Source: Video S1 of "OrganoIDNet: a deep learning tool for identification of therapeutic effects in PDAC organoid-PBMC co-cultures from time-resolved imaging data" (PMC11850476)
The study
The authors grow organoids from human and mouse pancreatic ductal adenocarcinoma (PDAC), film them in an Incucyte live-cell imager, and use a deep-learning program (a custom-trained StarDist model) to outline organoids and measure count, area, shape and health status under chemotherapy or with immune cells (PBMCs).

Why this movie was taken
It illustrates the program's health classification. Human PDAC organoids are shown in a single bright-field panel with no fluorescent dyes; the colours are computer-drawn masks. Each recognised organoid is classed by mean pixel intensity: green means brighter than a threshold (called healthy), red means darker (called unhealthy). Objects without a mask were not counted as organoids. The patient line and any treatment are not stated for this movie. The stated period is 100 h, and the paper's imaging interval is 4 h; no clock is printed. Scale bar 200 µm (printed "200 uM").

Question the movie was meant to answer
How do the brightness and assigned health class of individual organoids behave during long-term imaging?

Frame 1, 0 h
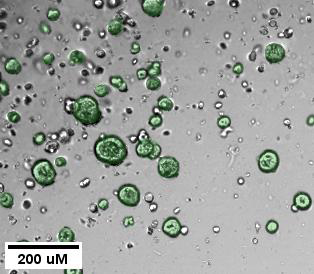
Pancreatic cancer cells are growing here as organoids: carcinoma cells that adhere to one another and form rounded, multicellular bodies instead of a flat sheet. In other PDAC cultures, a supporting matrix and growth factors sustain division, and polarised cells can pump fluid into a central lumen. Dying cells shrink, bleb and fragment, scattering and absorbing more light, so a collapsing organoid tends to darken. The experiment follows that optical change over about 100 h, using mean brightness as a proxy for health; it does not measure viability directly, and thickness or focus can also alter it.

At the start, every organoid the program recognises is classed healthy. Most are compact and smooth-edged, from roughly 25 to 95 µm across, suggesting cohesive cells and a population at different stages of growth. Several larger ones have a pale peripheral band around a textured centre, probably an epithelial rim around a lumen or a packed core; bright field alone cannot decide. Some neighbours already touch, so they may later fuse. Small, unclassified bodies between them are probably single cells, tiny clusters and dead-cell remnants, so some death may predate filming. Blurred organoids beside sharp ones suggest growth at different depths.

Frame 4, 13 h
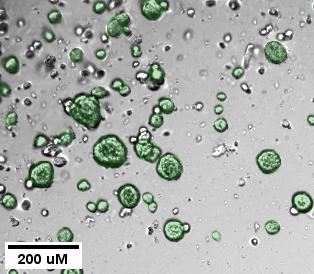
The carcinoma organoids are mostly growing and holding together, with no sign of widespread collapse. Several well-separated ones widen by roughly 5 to 14 µm over 13 h while keeping smooth, rounded borders. Cell division and enlargement probably drive this, but fluid uptake or flattening could contribute, since diameter alone cannot separate them. Their interiors stay granular, so a lumen is still unproven.

Neighbours also come together: a small organoid meets the shoulder of the large irregular one by about 9 h, and the central pair tightens its contact. New cadherin junctions could support this, although bright field cannot distinguish true fusion from overlap. Beside the upper-right organoid, a cell stretches into a spindle, probably by spreading on a surface; its identity is unknown.

Every recognised organoid remains classed healthy. Many newly counted small bodies were already present, so the rising count mainly reflects recognition, not new organoids.

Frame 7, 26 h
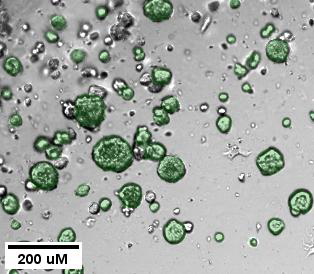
The carcinoma organoids keep growing and begin to remodel into larger bodies. The central one widens steadily from about 97 to 117 µm and reaches the neighbouring cluster, while several others gain about 8 to 13 µm. At the upper edge, a small sphere and its larger neighbour share one oval outline by 17 h and stay joined, which supports true fusion over overlap. The large irregular organoid rounds up, probably as cell adhesion and cortical tension minimise its exposed surface. Near the right edge, an organoid gains a curved internal boundary, possibly a lumen or folded epithelium.

Two bodies loosen instead. The small organoid on the shoulder of the large irregular one becomes a pale, flattened patch at 26 h, and the two-lobed body near the top turns dark and granular between 17 and 26 h. Both lose their masks rather than being classed unhealthy, so break-up can escape the health count; whether either is dying cannot be told from one or two frames. Every recognised organoid still counts as healthy.

Among the organoids, a cell extends thin branches, suggesting adhesion and spreading on a surface. The earlier spindle becomes shorter and more compact, so its elongation was not lasting spreading.

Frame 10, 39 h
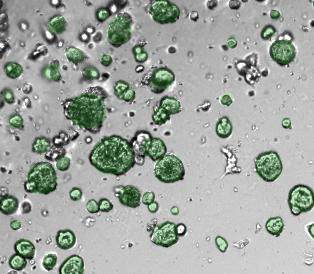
The carcinoma organoids now enlarge partly by joining. The large irregular one spreads toward the body on its left flank from 35 h and broadens from about 93 to 110 µm, although a refractile rim still marks that body at 39 h, so uptake is incomplete. A small sphere sitting above an organoid right of centre is gone by 39 h, and that organoid is longer toward it, probably after taking it in. Other contacts remain cleft. The central organoid still widens, to about 125 µm.

As they grow, the cores of the larger organoids darken: by roughly a tenth in the central one and a quarter in the large irregular one since 26 h. More cell layers in the light path would do this, so it need not mean ill health, and none is classed unhealthy.

Loosened bodies diverge. Near the top, the main lobe of the dark, granular body becomes smooth and masked again from 35 h. The small organoid on the shoulder of the large irregular one instead breaks into a ragged granular cap, probably dead or detached cells. Beside the central organoid, one lobe turns rough, refractile and unmasked from 30 h, its fate open. The upper-right clump regains and loses its mask, so mask loss alone is not death.

The branched cell extends further, then narrows into an elongated form, suggesting active protrusion and retraction.

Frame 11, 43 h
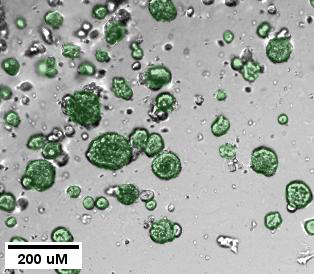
The carcinoma organoids mostly rearrange over these 4 h rather than grow: the central one stays near 125 µm. Just right of the large irregular organoid, two lobes lose the cleft between them and share one granular oval outline. They had shared one at 35 h and showed a cleft again at 39 h, so their joining may still be reversible, or focus may have hidden the boundary.

The lobe beside the central organoid becomes smooth, rounded and masked again, so its earlier roughness was probably reversible loosening or a focus effect. The upper-right clump likewise tightens and regains masks. Conversely, below and right of the oval pair, one partner of another doublet becomes dark, refractile clumps beside an intact sphere. It could be dying, but given those recoveries, one frame cannot decide. The ragged cap on the shoulder of the large irregular organoid does not re-form.

Where the branched cell had been, a rounded, granular body about 45 µm across now sits above irregular remnants, suggesting retraction, perhaps with other cells. It is counted as a healthy organoid; none is classed unhealthy.

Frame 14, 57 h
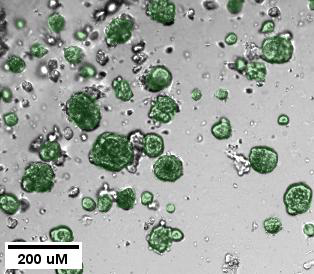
The larger organoids are growing darker inside while their size levels off. The core of the central one loses about a quarter of its brightness over these 14 h, and the organoids at the right lose a fifth or more, yet the central one stays near 125 µm. Lateral growth cannot explain this; cells packing into the interior, vertical thickening or early stress could. The right-edge organoid's once pale interior becomes granular, consistent with filling. All remain classed healthy, so the change is gradual and still above the threshold.

Cells also switch between compact and loosened states. The branched cell extends again by 48 h and touches the organoid to its right, staying spread through 57 h. A refractile body lower down rounds at 48-52 h, then becomes irregular. The clumped doublet partner and its sphere come under one rough outline about 80 µm across, arguing against that partner's death. The lobe beside the central organoid becomes a refractile strand by 57 h.

Some neighbours join: the large irregular organoid smooths over its left flank by 48 h, and the right-edge bud comes under its parent's outline. The lower-left bud remains distinct. The upper-right organoid widens from about 73 to 88 µm, probably too fast for division alone.

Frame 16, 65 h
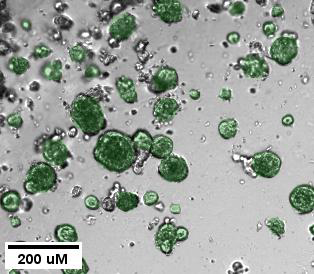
The larger organoids keep darkening without growing. The core of the central one loses about another fifth of its brightness over 8 h while it rounds without clear growth, and the organoids at the right edge and beside the branched cell lose comparable amounts. Cell packing, vertical thickening or stress in the interior could each cause it. None is yet classed unhealthy, so the class does not report this early phase.

Several loosened bodies come back together. Beside the central organoid, the refractile strand forms a smooth, masked lobe again by 61 h and keeps it at 65 h, though its lower end stays ragged; this second recovery argues against death of the whole lobe. The upper-right bodies loosen into an unmasked granular clump at 61 h, then compact into one rough organoid about 80 µm across by 65 h, probably through renewed adhesion and contraction.

On the right, the branched cell stays spread at 61 h, then shortens against its neighbour, suggesting attachment and pulling. The right-edge organoid's bud flattens into a smoother contour.

Others move the opposite way: a small organoid at lower right becomes jagged, and one in the row below the central organoid is dark, granular and unmasked at 61 and 65 h but keeps its round shape, so its fate is open.

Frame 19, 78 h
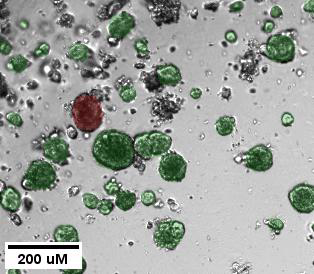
Gradual darkening now carries the first organoid across the threshold: the large oval one above and left of the central organoid is classed unhealthy at 74 and 78 h. Its core had already lost about half its early brightness by 65 h, so the class change marks a late point on a slow decline rather than a sudden event. It stays cohesive and about 100 µm across, so death is not shown. The central organoid and its neighbours are darkening too, but remain classed healthy.

Its neighbour to the right fares visibly worse: a rough-edged organoid scatters into dark, refractile granules by 74 h and stays so, possibly dying, yet simply loses its mask. The upper-right clump, masked again at 74 h, is scattered at 78 h. The top-edge organoid becomes granular at 78 h, but another near the top was granular at 74 h and smooth 4 h later, so one frame cannot settle it.

Beside the central organoid, two lobes come under one outline at 78 h, though a cleft remains and the nearer one was granular at 74 h, so fusion is unproven. The lower doublet rounds into one body from 70 h, consistent with fusion. The dark granular body in the row below becomes smooth again by 74 h.

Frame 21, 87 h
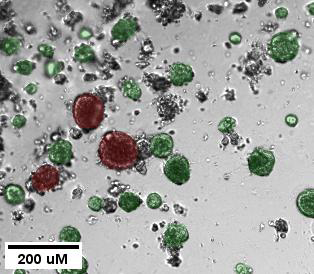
The field is losing recognisable organoids to break-up, while the large cohesive ones continue to darken; spreading stress or death would fit, though the cause is unknown. Three are classed unhealthy: the central one crosses the threshold by 83 h and one to its lower left by 87 h, joining the first. The central organoid stays about 117-121 µm across and the main body of the lower-left one about 80 µm, so neither darkened by shrinking; thickening or stress in a dense core is likelier.

Cell loss is clearer elsewhere. Right of centre, a small organoid narrows from about 57 to 47 µm as dark fragments collect below it, and the rounded lower doublet sheds a granular clump. A small organoid at lower right loses its mask and becomes a dark clump. One in the row below the central organoid also loses its mask by 87 h but stays round.

Beside the central organoid, the nearer lobe is dark granules by 83 h while the other stays round. The clump scattered since 74 h and the upper-right one have not recovered; the top-edge body is smooth at 83 h but granular again at 87 h, so its fate stays open. The bright remnant of the spread cell, still attached to the right-hand organoid at 83 h, is gone by 87 h.

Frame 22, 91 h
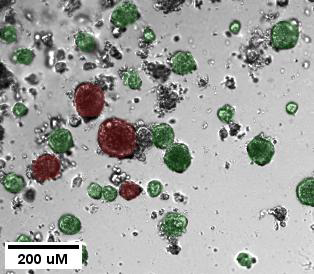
The organoids now separate into bodies that regain a rounded form and others that stay broken up. In the row below the central organoid, the granular body unmasked at 87 h is again smooth and masked. It had kept its round outline and size throughout, so a change in texture or focus explains this at least as well as loosening and re-forming. Beside the central organoid, the granular lobe regains a rounded outline, though unmasked, so 87 h was not its final collapse. The clump scattered since 74 h remains broken up, as do the upper-right clump and the small lower-right body, so cell loss or death is likelier there.

A fourth organoid, the pointed one in the same row, is classed unhealthy without clear shrinkage or fragmentation. Its core had lost more than half its early brightness over the preceding days, so this is the end of a slow decline. Just above it, loose cells or fragments remain as bright, rounded beads, suggesting detachment or blebbing. The other three unhealthy organoids stay cohesive with little change in size, which does not favour continuing cell loss from them.

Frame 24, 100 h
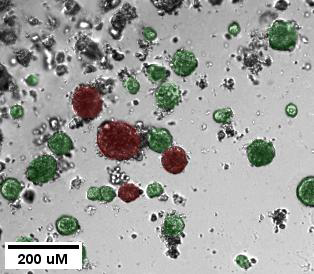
The organoids end in both directions at once, re-forming in some places and breaking apart in others. The clump above and right of the central organoid, scattered since 74 h, is a rough, masked sphere about 75 µm across by 96 h and holds it, so many of its cells probably still adhere and contract. A darker clump above it compacts by 100 h. The upper-right clump stays scattered.

The central organoid extends from about 118 to 130 µm wide toward the granular lobe, which loses its round outline, suggesting partial uptake or spreading. It is now the darkest organoid in the field.

Five organoids are classed unhealthy at 96 h, when the rounder one below the central pair joins without shrinking, after a long gradual darkening. Four remain at 100 h: the lower-left one elongates as its attached bud comes under its outline and returns to the healthy class, although its mean brightness hardly changes. It therefore sits near the threshold, and this reversal does not show recovery.

At upper left, several healthy-classed organoids become dark, unmasked clumps between 96 and 100 h, possibly collapsing, although similar bodies there had regained masks before. Neither brightness class nor mask loss proves death.

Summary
Pancreatic carcinoma cells adhere into multicellular organoids, which enlarge through probable division, swelling and joining with neighbours. From 0 to 39 h, growth and cohesion dominated: the central organoid widened from about 90 to 125 µm, while some buds and neighbours came under shared outlines, consistent with fusion. Its width then levelled off, with a late extension toward a granular neighbour, but the larger organoids kept darkening. The central core lost about half its 13 h brightness by 65 h, against a steady background, so lateral growth cannot explain the later darkening; cell packing, vertical thickening, filling of the interior or stress could. Several bodies meanwhile alternated between granular clumps and compact spheres. From 74 h, break-up became more common: recognised organoid area fell by about a quarter from its 52 h peak by 100 h, while dark unmasked material roughly doubled. Clumps at the top edge and upper right were scattered at 87 and 100 h, suggesting death without proving it, whereas one scattered from 74 to 91 h was a sphere by 96 h. The cause of the decline is unknown.

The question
Brightness fell gradually and the class changed late. Among organoids wider than 50 µm, median core brightness fell from about 0.53 of background at 13 h to 0.32 at 100 h, yet every recognised organoid was classed healthy through 70 h. One was unhealthy at 74 h, two at 83 h, three at 87 h, four at 91 h, five at 96 h and four at 100 h. Those crossing were cohesive and did not shrink as they crossed. The lower-left organoid returned to healthy with almost unchanged mean brightness, so class changes near the threshold mean little. In the paper's movie of untreated organoids in its sandwich protocol, median core brightness stayed near 0.5-0.6 of background, so darkening is not inevitable, though culture conditions may differ. Visibly fragmented bodies usually lost their masks instead, so the class misses much of the apparent damage. In other bright-field work, dead organoids could still be counted as organoid area without a death dye [PMC10060271]. Without a viability marker or known treatment, this movie cannot show whether darkness tracks health.

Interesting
1. Darkening came well before any class change and continued after growth levelled off. The right-edge organoid's pale interior also became dark and granular, so packed or dead cells may be filling it. I am confident of the darkening, less so of its cause. Z-stacks with a death dye, a hypoxia probe and a nuclear reporter would separate thickening, filling and core death.

2. Organoids loosened and re-formed, some more than once. Living cells may lose and regain adhesion or contractility, but some bodies kept their size and round outline while losing masks, so focus or texture may contribute. Late break-up was concentrated toward the top and upper left. E-cadherin and F-actin reporters, myosin inhibition, and caspase mapping in replicate wells would test this.

3. A branched cell extended, rounded and spread again against an organoid (39 to 57 h), shortened to a bright attached body by 70-83 h, and was gone by 87 h. It could be a fibroblast or a mesenchymal-like carcinoma cell; engulfment, detachment and death are all possible. Lineage labels, with vimentin and EpCAM staining, would distinguish the cell types.

